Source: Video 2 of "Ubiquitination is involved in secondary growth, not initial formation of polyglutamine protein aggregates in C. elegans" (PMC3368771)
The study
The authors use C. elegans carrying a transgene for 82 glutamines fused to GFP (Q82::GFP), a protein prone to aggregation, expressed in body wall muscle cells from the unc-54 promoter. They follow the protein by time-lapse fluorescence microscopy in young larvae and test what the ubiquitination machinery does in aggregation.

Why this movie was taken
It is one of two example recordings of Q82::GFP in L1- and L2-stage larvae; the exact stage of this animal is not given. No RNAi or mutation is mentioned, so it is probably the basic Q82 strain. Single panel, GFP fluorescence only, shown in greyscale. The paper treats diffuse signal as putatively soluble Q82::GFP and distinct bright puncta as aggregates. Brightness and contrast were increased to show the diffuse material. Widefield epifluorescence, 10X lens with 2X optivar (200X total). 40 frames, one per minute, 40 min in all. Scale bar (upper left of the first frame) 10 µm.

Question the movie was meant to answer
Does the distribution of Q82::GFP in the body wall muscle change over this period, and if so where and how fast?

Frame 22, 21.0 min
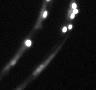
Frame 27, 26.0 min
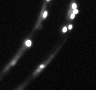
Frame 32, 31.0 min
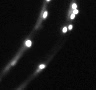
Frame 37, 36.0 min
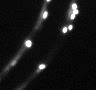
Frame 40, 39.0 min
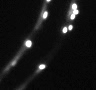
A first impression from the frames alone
Depletion is one-sided: the process toward the older aggregates nearly vanishes while signal on the opposite side persists. Seen: after 26 min the process on one side becomes almost invisible, whereas the patch on the other side only narrows to a taper and the band farther along keeps clear signal to 39 min. Inference: the aggregate may lie near a cell boundary, so the far stretch is a neighbour with its own pool. Alternatively, part of this cell's Q82::GFP is held in a form or compartment that is not captured. The first reading would make conversion a natural map of cell borders; the second would reveal a protected pool.

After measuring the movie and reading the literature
New protein clump drains muscle unevenly, both sides
In one worm muscle band, diffuse polyglutamine protein drained strongly toward a new clump from one side and only over a short stretch on the other, most simply because the clump formed near one end of its muscle cell, although no cell border was visualised.

What cannot be tested comes first. Whether the persistent stretch is a neighbouring cell needs a membrane marker, or FLIP of diffuse Q82::GFP. Neither exists for this animal, and the paper's FLIP concerns mCherry::ubiquitin. The following rests on one formation event in one animal.

The first reader saw loss of diffuse signal on one side of a new aggregate only. The asymmetry is real: at 7-9 µm from the aggregate, 0.30-0.39 of the signal remains on the side of the older aggregates and 0.92-1.01 on the other. But the other side drains too, close to the aggregate. About 4.5 µm away signal falls from 391 to 171, with a midpoint of 28.0 min against 27.4-27.6 min on the first side. Depletion is two-sided and unequal in extent.

The simplest reading is an aggregate formed near one end of a muscle cell, emptying a shared pool. The bright patch already ended near the place where depletion fades, followed by a dim notch, before the aggregate existed. I put this at about 65%.

Several measurements weaken it. The other band brightens by 17%. Corrected for this, the stretch just beyond the presumed edge may itself lose 10-20%, and full persistence starts only about 12 µm from the aggregate. A blurred step fits only slightly better than a smooth ramp, and a free edge fit was unconstrained. Overlapping tapered cells and widefield blur could cause this, but an internal barrier or slow pool is not excluded.

Close to the aggregate a taper keeps more signal than its mirror position (397 against 173 at 6 px) and lags by about 2 min. It is still falling at the end. A nuclear or bound pool, an elongated deposit or a satellite deposit cannot be separated here.

In Video 1, 3 of 4 formation events show clear loss on one side, with weaker loss on the other that is within background spread. Asymmetry is thus common in these recordings. Two-sided loss is established only in Video 2, and most edges in Video 1 coincide with older aggregates or the frame edge.

The paper reports that puncta appear as diffuse material disappears. Its figures follow aggregates only, and I found no mention of how far depletion reaches. Rapid exchange of soluble polyglutamine in worm muscle is known from FRAP. What remains new is a spatial detail in one event, with a largely expected explanation. Neither a map of cell borders nor a protected pool is demonstrated.

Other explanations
1. Internal barrier, or an immobile or slowly exchanging pool, in the same cell for the far stretch: about 15%. For: graded recovery, no membrane marker. Against: it would have to begin about where the patch already ended.
2. Graded or limited diffusion in one continuous cell: about 10%. For: the ramp fits nearly as well. Against: equal distances on the two sides give very different loss; strongest loss on the long side extends about 7 µm with little gradient.
3. Protected or slow pool in the near taper (nucleus, bound material), in addition to any cell edge: about 30%. For: excess over the mirror side, 2-min lag. Against: still draining at the end; an elongated or satellite deposit, or cell thickness, would look alike.
4. Aggregate blur alone for the near taper: about 15%. Against: perpendicular halo 2-25 grey levels at 6 px, taper pixels 70-90.
5. Bleaching, drift or focus for the main asymmetry: under 5%. The left band rises; drift is under 1 px. The brightening is unexplained and does affect the size of loss beyond S58.

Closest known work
Nearest: PMC3368771 (opened), the source: concurrent loss of diffuse material in this movie. Left as new: the unequal extent of that loss on the two sides, in one event.
PMC7038566 (opened, passages): soluble Q40::YFP in worm muscle recovers rapidly after bleaching, foci do not; no depletion time-lapse in the passages read.
PMC8368079 (opened, passages): mHtt inclusions in yeast need a cytoplasmic threshold; cytoplasmic intensity stays fairly constant, unlike here.
PMC3610634 (opened, passages): prion domain moves between muscle cells in vesicles; not a bulk soluble pool.
PMC3793928 (opened, passages): low-conductance electrical coupling of muscle cells; no protein transfer in the passages read.
PMC3386994 (abstract only): HttQ103 left in the cytosol of cells with inclusions is monomeric.
PMC10624427 (abstract only): polyQ amyloid frequency against concentration; no spatial map.

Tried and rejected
Bleaching, drift and focus as the cause of the asymmetry. Blur as full cause of the near taper. Withdrawn from my first version: 'nothing is lost beyond a fixed edge', because normalisation leaves 0.79-0.90 at S58-66 and a ramp fits nearly as well as a step; and two-sided loss in Video 1, because the weaker sides are within background spread. The edge fit failed and then was unconstrained. A possible second event at the top of the left band in Video 2 (adjacent stretch 19 to about 16-17 while top puncta rise 67 to 87) is cut by the frame and was not used.

